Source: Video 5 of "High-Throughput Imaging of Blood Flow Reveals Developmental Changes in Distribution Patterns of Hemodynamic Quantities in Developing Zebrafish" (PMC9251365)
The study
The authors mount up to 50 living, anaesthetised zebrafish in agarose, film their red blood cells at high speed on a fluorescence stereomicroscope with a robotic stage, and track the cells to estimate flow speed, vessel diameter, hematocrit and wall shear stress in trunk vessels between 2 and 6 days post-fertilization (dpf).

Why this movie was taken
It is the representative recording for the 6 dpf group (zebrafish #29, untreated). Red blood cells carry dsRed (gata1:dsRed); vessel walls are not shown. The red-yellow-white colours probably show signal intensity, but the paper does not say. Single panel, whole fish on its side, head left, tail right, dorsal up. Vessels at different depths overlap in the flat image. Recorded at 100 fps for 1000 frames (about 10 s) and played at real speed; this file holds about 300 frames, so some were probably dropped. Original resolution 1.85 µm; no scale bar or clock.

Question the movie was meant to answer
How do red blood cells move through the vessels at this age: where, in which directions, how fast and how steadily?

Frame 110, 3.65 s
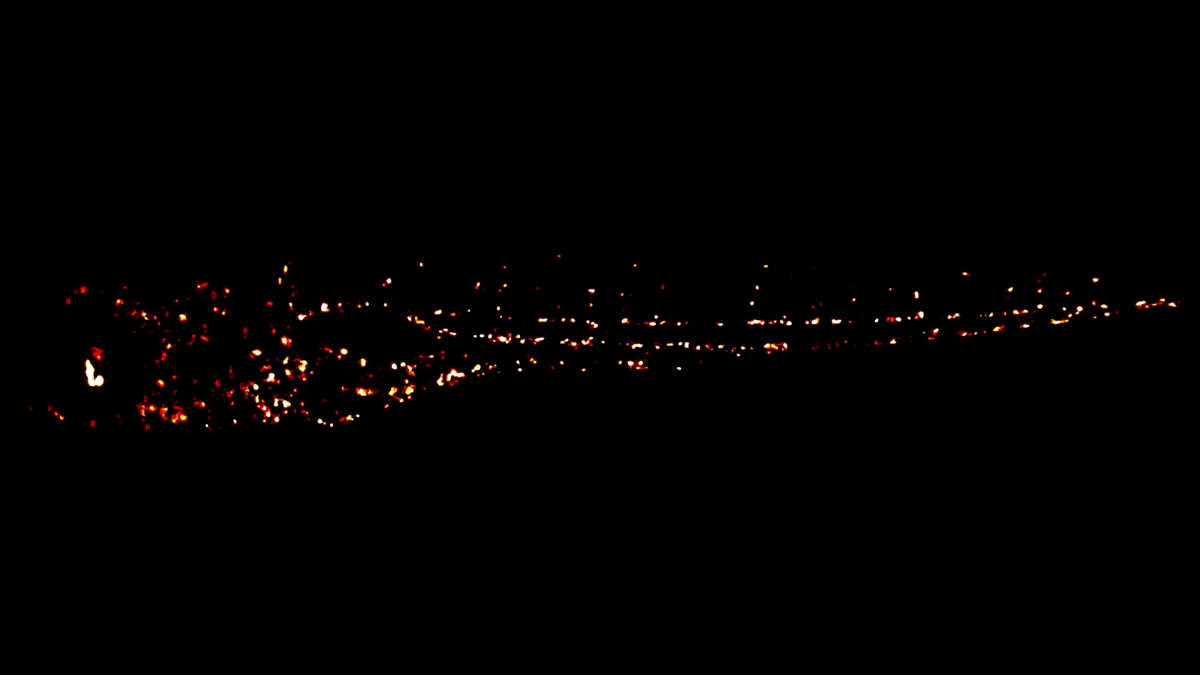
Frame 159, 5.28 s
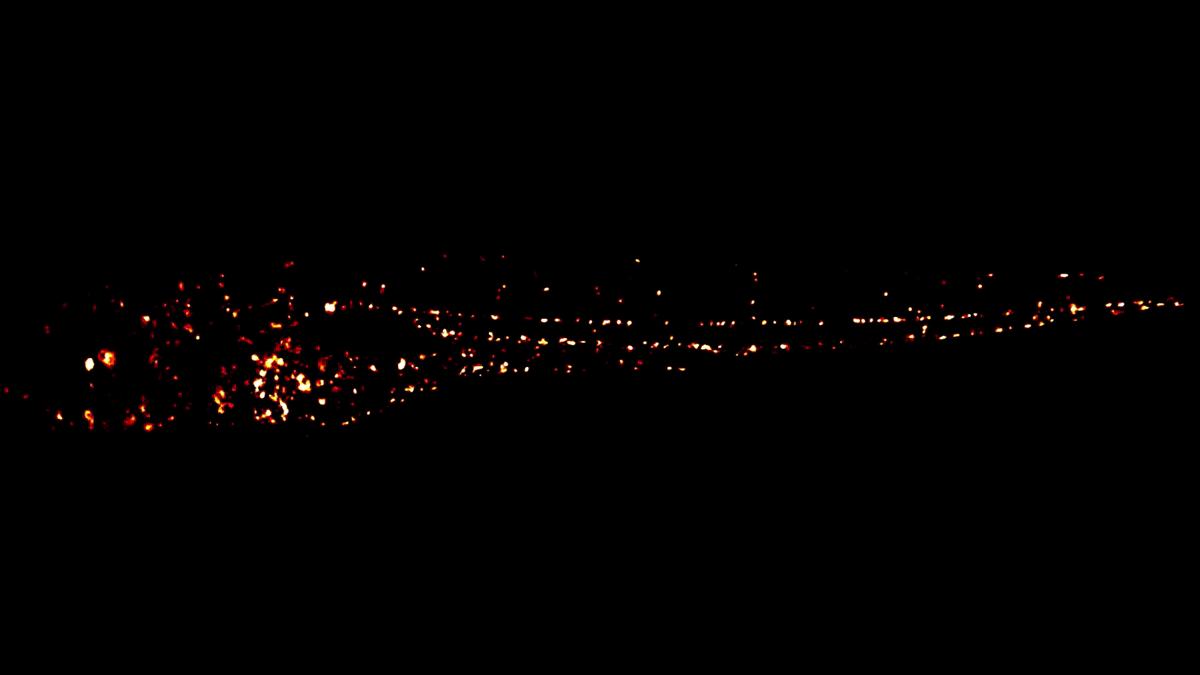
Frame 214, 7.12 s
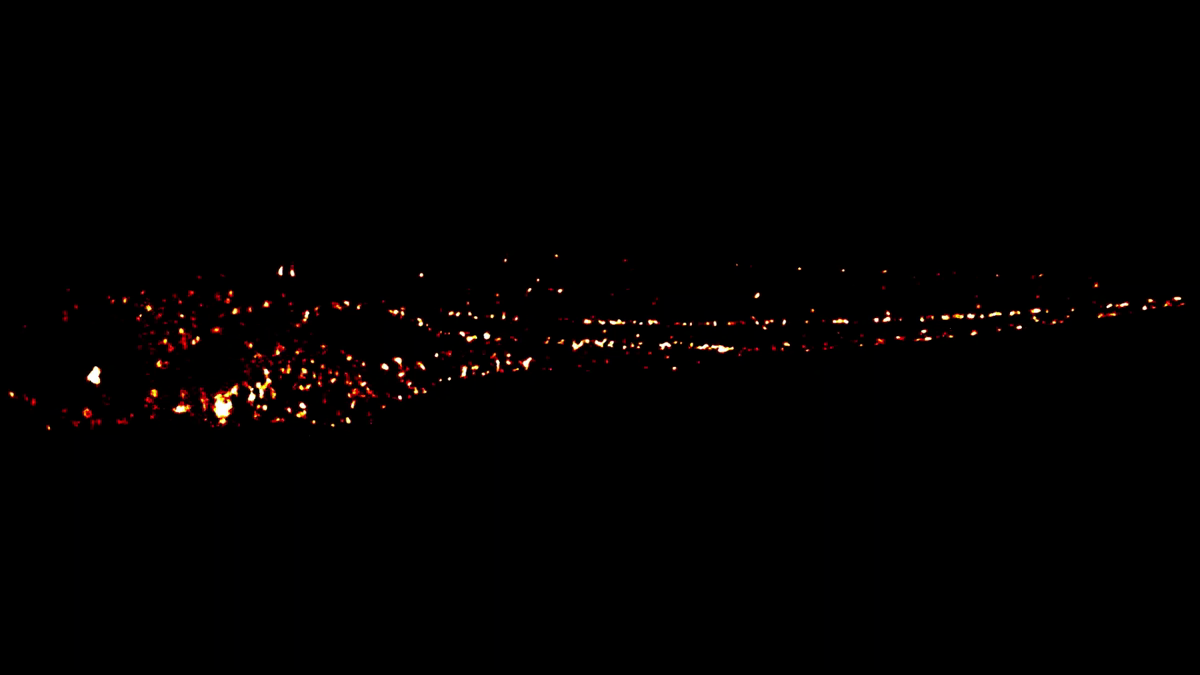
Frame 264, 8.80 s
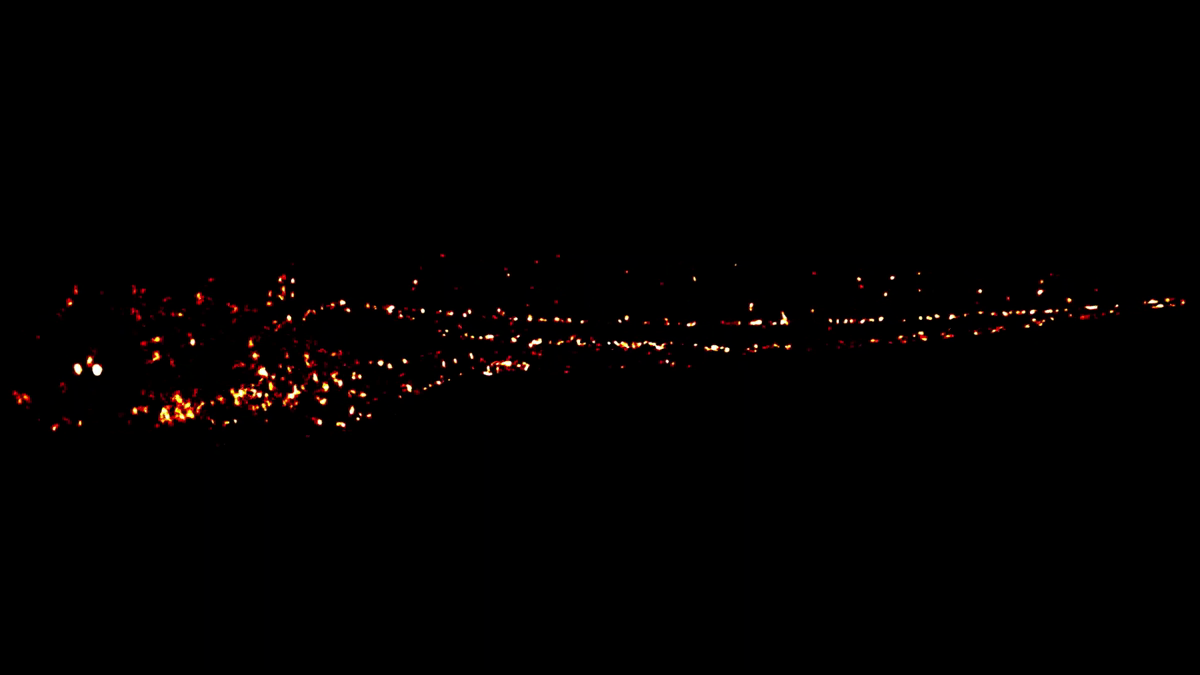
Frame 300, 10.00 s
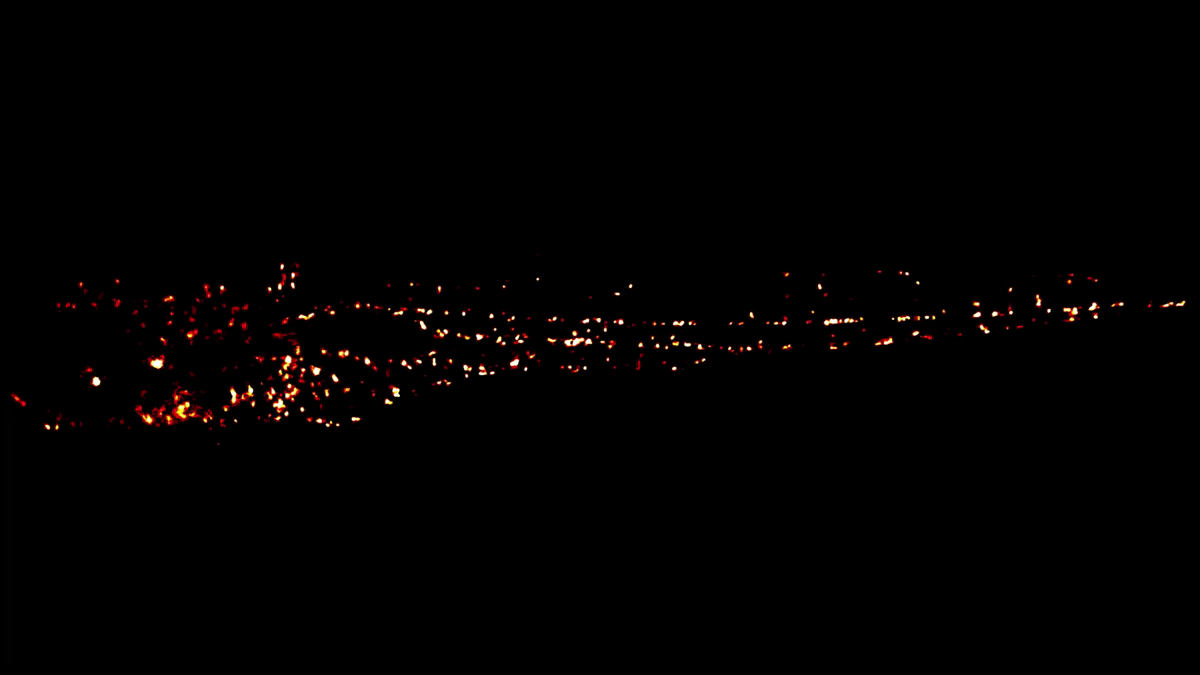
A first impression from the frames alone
Red cells seem to accumulate behind the heart during weak loads before the chambers fill heavily. The kymograph shows weak ventricular red-cell bands from about 4.8 to 5.9 s and strong ones from about 6.2 s, at unchanged rhythm. During the weak spell, the close-ups show cells crowding behind the atrium (5.12, 5.28, 5.42, 5.99 s). The large compact heart loads follow (6.25, 6.56, 6.86, 7.12 s). This order suggests that the cardinal vein junction, sinus venosus or liver vessels briefly store cells and then release them. The notes give uneven venous delivery as a cause. Temporary storage next to the heart is a more specific, testable inference. Only one such episode is clear, and crowding persists at 6.86 s, so the streams may be independent.

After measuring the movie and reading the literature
Crowded blood cells reach the heart late
In one episode in one 6-day-old zebrafish, four weak heartbeats coincided with red cells crowding in the liver and the vein behind the heart, and heavier beats followed as the crowd moved forward; delayed arrival of dense streams explains this best, but a brief hold-up is not excluded.

Red cells were seen to crowd behind the heart while it was lightly loaded, in one episode in one fish. Over four beats (5.05-5.95 s) ventricular peaks fell to 176-204 units, then rose to 287-356 over the next four, at steady rhythm. Signal in the liver, common cardinal vein trunk and inlet rose from 242 to 443 and then fell to 278, opposite to the ventricle. The observation is confirmed; clipping would weaken it, not create it.

The cause is untested. There is no plasma tracer, depth information, cell count or second 6-day fish. The test for a general liver-to-ventricle lag failed here (p=0.37 and 0.26) and in 0 of 2 younger fish; inlet signal led the ventricle in 2 of 3. Two weak beats had no crowding, and nine of nine beats after 7.4 s stayed strong although the liver had emptied.

What moves is visible. The liver signal passes from back to front, peaking at 5.48, 5.89 and 6.56 s (lag 1.10 s, r=0.83, p=0.001), at about 18-32 px/s, near the 13-27 px/s of tracked cells. A second dense stream moves down the cardinal vein and reaches the inlet at about 6.1-6.3 s. Two dense streams arriving together after a sparse stretch is my best reading, about 60%.

Several measurements favour a brief hold-up, about 25%. Liver and hepatic-vein cells were slower at 4.8-5.4 s, though on few tracks (2 of 9 liver tracks stalled), and a second tracker and frame correlation agree on liver slowing. The vein trunk slowed from 62-78 to 58 px/s, yet its estimated cell flow rose while the ventricle was weakest. Trunk-to-ventricle lag, 1.24 s, exceeds simple travel time. One bright spot stayed at a liver entry point from about 3.5 to 6.3 s, with cells piling around it. Against holding, 0 of 10 liver tracks were stalled at 5.4-6.0 s.

So the order of events is supported in one case, while storage and release is neither shown nor excluded. The parts of the source paper read (text passages, Figures 2 and 5, Fig. S19) do not report it: the heart region is discarded and hematocrit is time-averaged. Figures 1, 3, 4 and 6-10 were known only by caption. The nearest paper opened models uneven hematocrit in zebrafish trunk vessels (PMC10721208). Counting cells in and out of the liver per beat, in the full 100 fps recordings of other 6 dpf fish, would decide.

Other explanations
(A) Brief hold-up and release near the heart (the reader's idea), about 25%. For: stock and load opposite; slower liver and hepatic-vein cells at 4.8-5.4 s; long trunk-to-ventricle lag while trunk flow estimate is already high; 1 persistent bright spot at (284,406) from about 3.5 to 6.3 s with cells piling around it at 4.8-5.5 s, gone by 6.5 s. Against: liver front keeps moving; 0 of 10 tracks stalled at 5.4-6.0 s; heart stays loaded after the liver box falls, 9 of 9 beats. Only 1 episode, so release as a mechanism is untested. (B) Independent streams and coincidence, about 12%. For: no significant liver-to-ventricle lag here or in 0 of 2 other fish; 2 weak beats without crowding; front lag not stable after 6.8 s. Against: posterior liver to inlet p=0.010, anterior liver to inlet p=0.014, uncorrected for about 15 tests. (C) Focus, display or contraction effect, about 3%. Steady rhythm, no repeated frames and moving fronts argue against it; clipping mutes contrast. A change in chamber contraction is untested because walls are not labelled.

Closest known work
Nearest opened: PMC10721208 (keyword passages), a cell-and-plasma model of zebrafish trunk microvessels in which network pattern changes hematocrit partitioning and perfusion. Same: uneven distribution of red cells between vessels. Different: trunk, not liver or heart loading over time. PMC11480766 (opening and abstract): red cells linger at microfluidic bifurcations; resembles the 1 liver spot, but in vitro. PMC9251365 (source, opened): same movie, trunk averages only. PMC5054008 (opened, keyword search on stalling words returned no match). PMC5946799 (abstract only): heart flow maps at about 3 dpf by heartbeat phase. PMC6750893 (abstract only). Left as new: one visible episode linking liver and cardinal-vein cell density to a 4-beat dip and recovery in cardiac red-cell load at steady rhythm. Nine searches returned no paper on this, but they match titles and abstracts only.

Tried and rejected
Eight box signals (liver, inlet neck, CCV, gut, outflow, PCV, head, aorta) against ventricular and atrial beats: none significant at 0.05 (lowest p=0.086, neck to atrium). Hepatic vein to ventricle p=0.86, inlet junction to ventricle p=0.107. The liver posterior-to-anterior lag outside the episode: r=0.57-0.85 before 3.8 s, but -0.45 to 0.54 after 6.8 s. Inlet junction to ventricle after 7.5 s: r=-0.01 to 0.43. First kymograph speed fits aliased in some windows (123-199 px/s); the bounded fit was not itself run on synthetic data, though the earlier estimator recovered a synthetic 40 px/s. Its windows are 1.4 s long and overlap, so they blur a 1 s spell. Cell-number conversion dropped. Correction to my first version: ventricular peaks at 7.5-10 s are 299-385, not 213-385 (213 was an atrial value).

